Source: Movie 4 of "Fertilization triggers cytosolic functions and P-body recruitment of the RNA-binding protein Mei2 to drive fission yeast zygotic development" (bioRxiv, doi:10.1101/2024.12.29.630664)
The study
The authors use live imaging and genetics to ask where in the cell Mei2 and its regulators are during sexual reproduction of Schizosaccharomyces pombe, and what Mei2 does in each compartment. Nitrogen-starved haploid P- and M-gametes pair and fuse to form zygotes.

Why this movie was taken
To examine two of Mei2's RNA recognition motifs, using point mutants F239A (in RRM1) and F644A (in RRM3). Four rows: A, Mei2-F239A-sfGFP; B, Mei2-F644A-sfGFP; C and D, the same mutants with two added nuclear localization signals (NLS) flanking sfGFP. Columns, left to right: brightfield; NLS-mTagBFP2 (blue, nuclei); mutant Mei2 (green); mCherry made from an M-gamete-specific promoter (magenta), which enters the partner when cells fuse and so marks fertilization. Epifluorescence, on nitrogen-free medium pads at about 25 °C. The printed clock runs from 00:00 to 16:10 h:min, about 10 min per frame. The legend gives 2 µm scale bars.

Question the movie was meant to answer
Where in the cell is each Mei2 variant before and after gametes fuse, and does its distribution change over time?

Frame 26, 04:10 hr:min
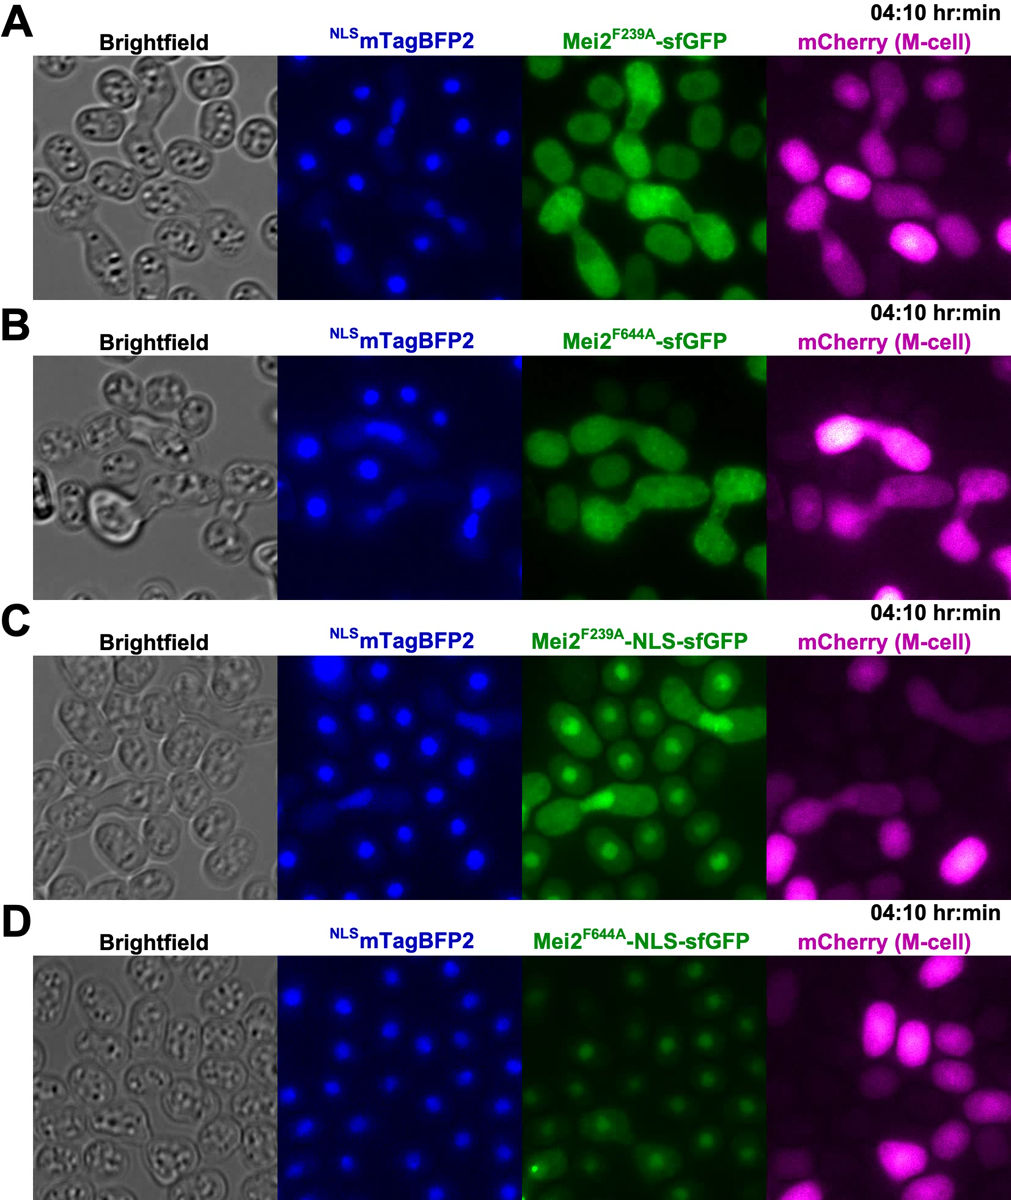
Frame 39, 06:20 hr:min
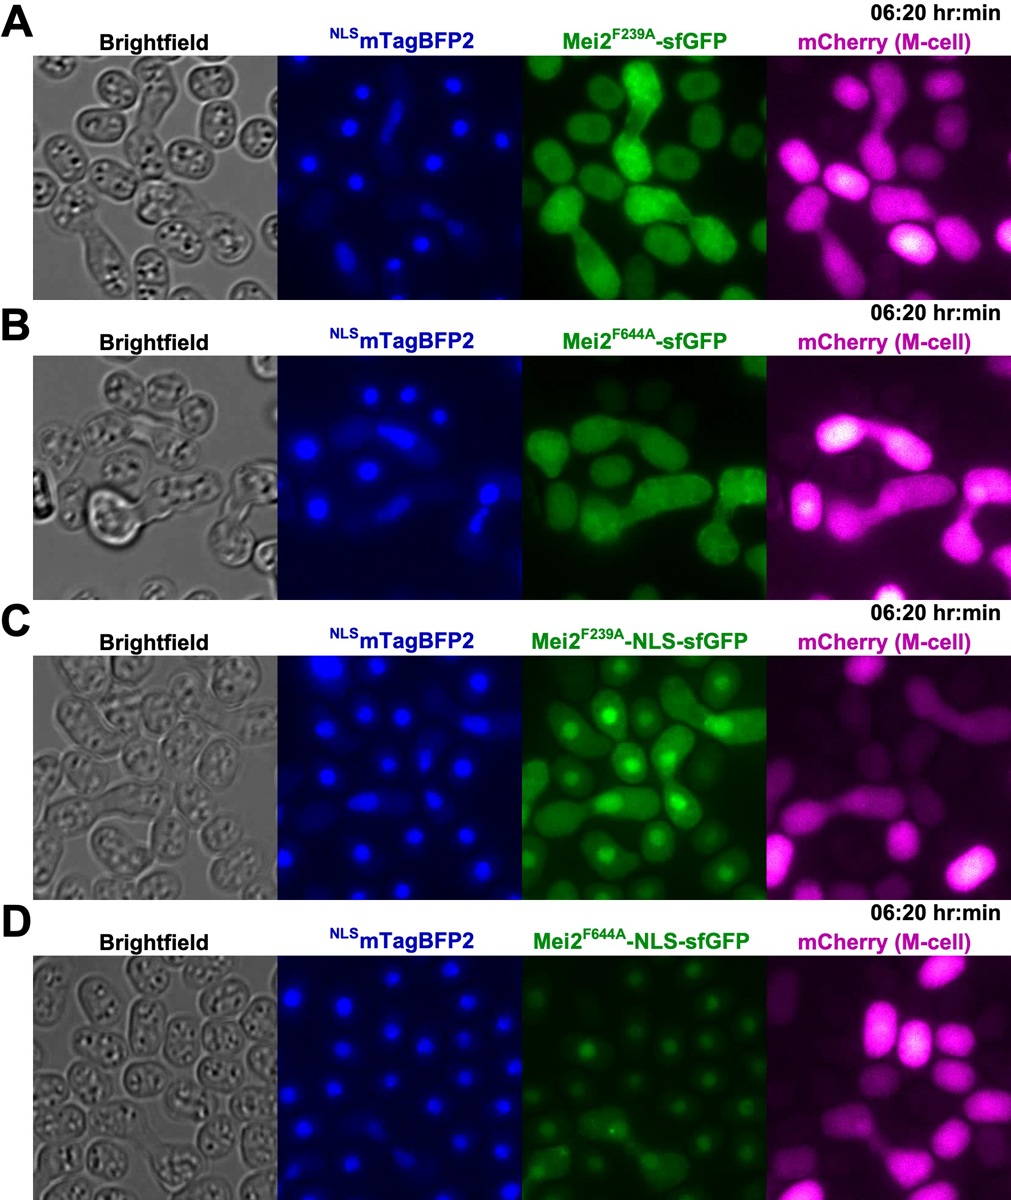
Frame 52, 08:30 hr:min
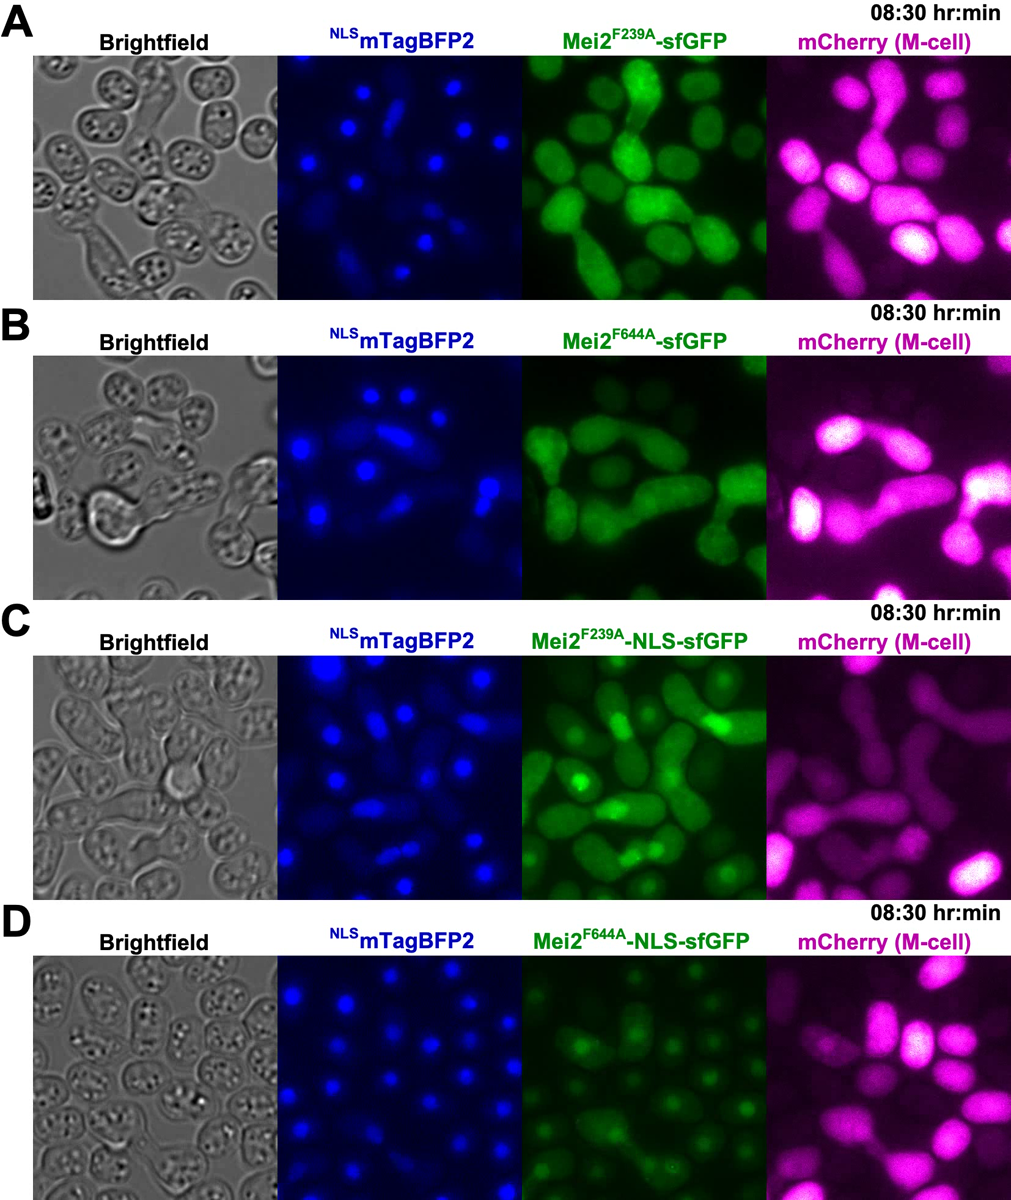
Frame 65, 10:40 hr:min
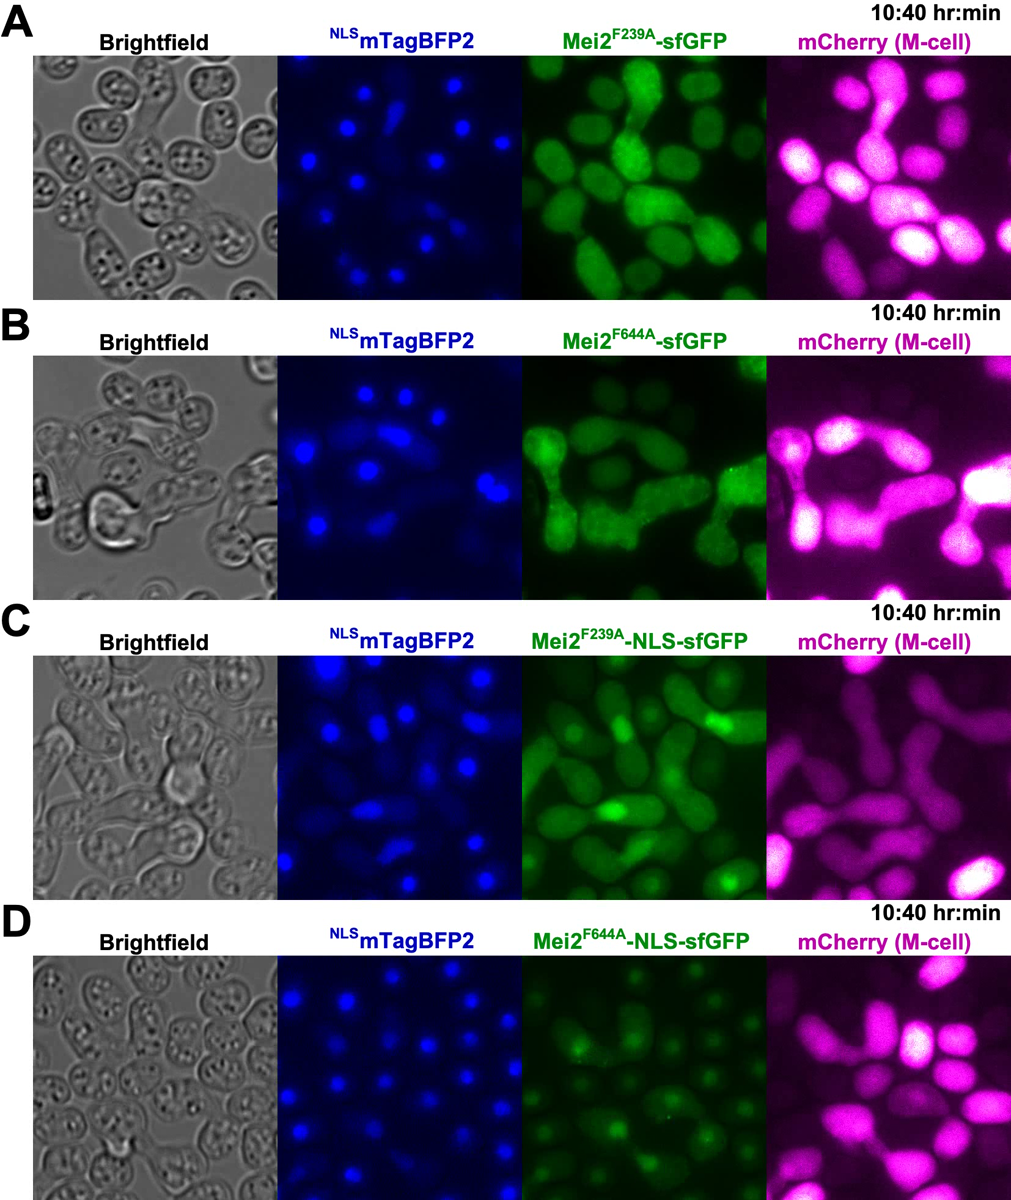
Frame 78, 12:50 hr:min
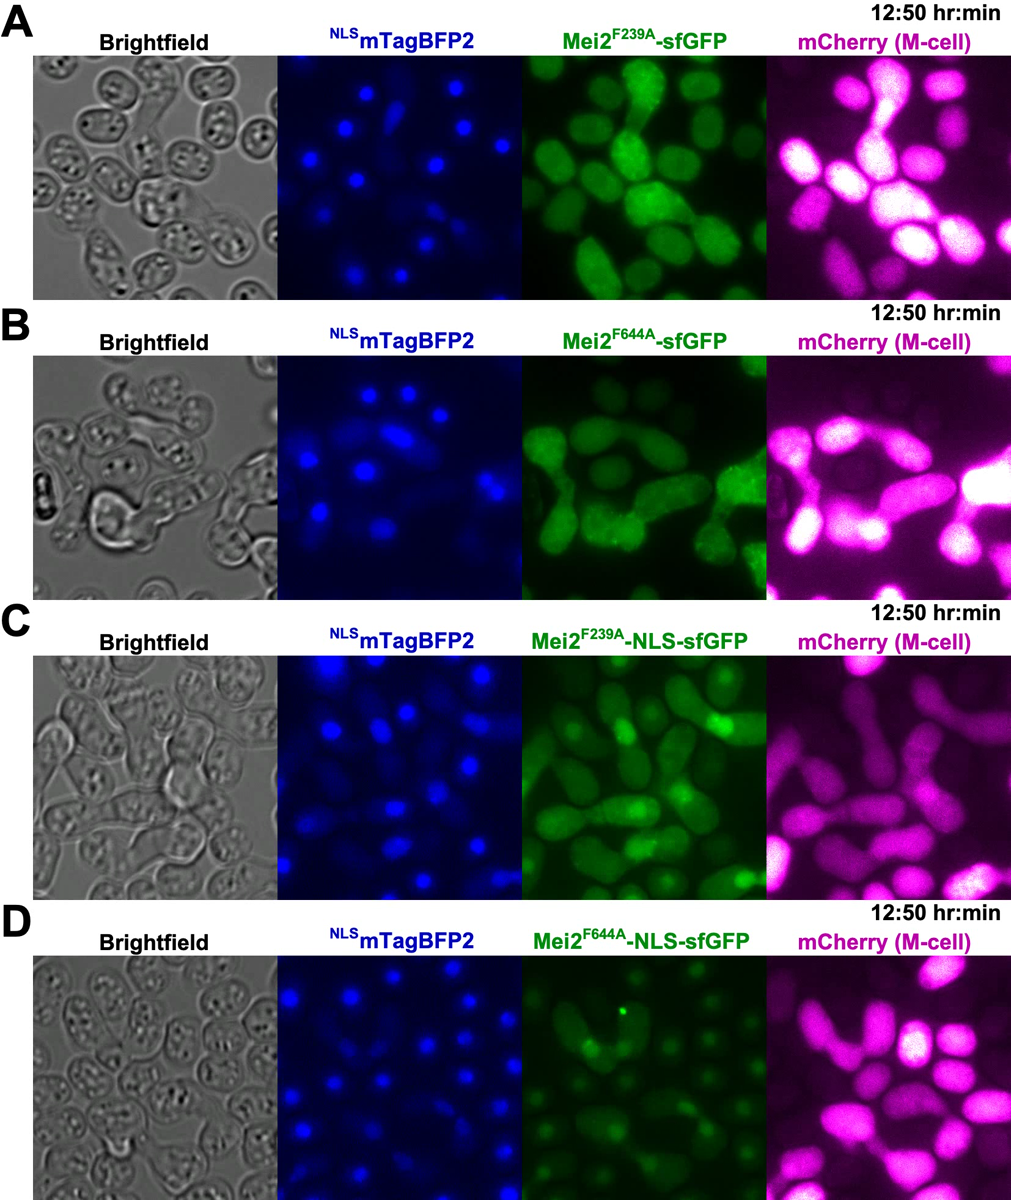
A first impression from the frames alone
The RRM1 mutant is under-represented in nuclei without an NLS, yet stays nuclear after fertilization when given one. Measured in notes: F239A over gamete nuclei is about 0.8 of nearby cytoplasm while mCherry is about 1.1. F239A-NLS zygotes stay two- to threefold nuclear-enriched for hours and disperse mainly around nuclear division. A companion wild-type Mei2-NLS zygote fell from about 2.2 to 1.2 after fusion. Inference: RRM1 may be needed both for normal nuclear occupancy and for fertilization-triggered relocation, perhaps because Mei2 shuttles with an RNA cargo. A simple 'RRM1 is an import signal' model explains only the first defect.

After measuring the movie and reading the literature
RRM1-mutant Mei2 enters and leaves nuclei poorly
A fission-yeast RNA-binding protein with one damaged RNA-recognition domain is scarce in nuclei, yet in four of five fused cells it stayed nuclear when given an import tag; the source paper already reports this.

What could not be tested comes first. Steady-state ratios cannot separate import, export and retention; that needs photobleaching or an export block on the mutant, which this video cannot give. And at half an hour and one hour after fusion my few cells do not separate mutant from wild type (p=0.25, 5 versus 3 zygotes).

Mei2 must work in both nucleus and cytosol after two yeast gametes fuse. The first reader saw that Mei2 with a damaged first RNA-recognition motif (F239A) is scarce in nuclei, but stays nuclear after fertilization when given import signals.

The first half is solid in this field. In gametes F239A over nuclei is 0.88 of nearby cytoplasm (n=14) while mCherry is 1.19; wild-type Mei2 in Movie 2A is 1.03 (n=22). Three of three F239A zygotes are at 0.63-0.74 at two hours, against mCherry 0.99-1.32. The fall after fusion is not specific, because the blue nuclear marker falls as much or more.

The second half holds in four of five F239A-NLS zygotes, which stay at least 2.3-fold nuclear at the times sampled to six hours. The fifth falls to 1.6 within half an hour. Three of three wild-type Mei2-NLS zygotes fall from about 3 to 1.5-1.8 at two hours and 1.1-1.3 at six. At two hours the genotypes separate completely, also after dividing by the blue marker's change (1.09-1.32 versus 0.83-1.04; p=0.036, uncorrected). At four hours the normalised values overlap.

Dispersal at division is not a Mei2 property: in two of two divisions the blue marker spreads in the same frames.

Could retention merely reflect arrested development? Partly, perhaps. But a Fig. 4A zygote from a cross that sporulates still shows nuclear F239A-NLS, and the authors' ten cells per group fall significantly at 30 minutes only in wild type (Fig. S2L).

The source paper states the whole finding: F239A lowers nuclear signal, either RRM mutation impairs export of the NLS form, and RRM1 supports both localization and export. Figs. 2D-I, S2L and S4B and the Movie 4 legend show it. Its Discussion says direct RNA binding by RRM1 is unproven, so the reader's RNA-cargo idea is untested. The paper reports F644A-NLS behaving alike; I viewed but did not measure it.

Earlier papers I opened by keyword establish Mei2 shuttling and meiRNA trapping. What is left is only a caution about normalising to the nuclear marker.

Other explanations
1. Developmental arrest or nuclear shape as the main cause of retention (about 15%; a contributor to the ratios about 25%). For: BFP N/C also falls after fusion, to 0.52-0.57 of pre-fusion in 3 wild-type zygotes and 0.60-0.74 in 5 F239A-NLS; no separation at 0.5-1 h. Against: the 2 h gap survives BFP normalisation; Fig. S2L has a significant 30 min fall only in wild type; and in Fig. 4A one F239A-NLS zygote supplied with wild-type Mei2-NES, a cross that sporulates at about 90%, still shows nuclear F239A-NLS (one untimed image).
2. Non-specific dispersal at division (about 90% for that detail only): blue and green drop together in 2 of 2 divisions.
3. Thin neck or cell geometry explaining low F239A (under 5%): mCherry over gamete nuclei is 1.19 and in zygotes at 2 h 0.99-1.32. Later mCherry in A1 and A2 saturates (0.38 and 0.53 of pixels at 6 h) and was not relied on.
4. RRM1 as an import signal only (about 10%): does not explain retention in 4 of 5 NLS zygotes.
5. Display scaling (under 5%): green unsaturated in frames tested; an unknown gamma could change absolute ratios.

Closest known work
Nearest: source preprint 10.1101/2024.12.29.630664 (opened), same result and same movie; nothing of the main finding is left as new. PMC6170507 (opened by keyword): Mei2 shuttles, meiRNA traps it in the nucleus, and nuclear-targeted Mei2 still needs its C-terminal RRM; no RRM1 transport role in the passages read. PMC6789587 (opened by keyword): Mei2 is a shuttling protein caught by meiRNA at sme2; no RRM1 localisation result in the passages read. PMC4077057 and PMC7859202: abstract openings only. Sato et al. 2001 FEBS Lett on Mei2 shuttling was not available to open.

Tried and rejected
A check gamete segmentation lost most cells in several rows; a check replaced it, but rows B (n=1) and C (n=3) are still unusable. A check gave only NaN through a masking error; fixed in a check. BFP ratios for Movie 3B are meaningless (display background zero). Rejected: cell geometry for low F239A; Mei2-specific release at division; and my own earlier wording that F239A 'falls further' after fusion as a Mei2 effect, since BFP falls more. Row D was viewed but not tracked, so F644A statements rest on Figs. 2I and S2L. Fusion frames and zygote outlines were set by eye.

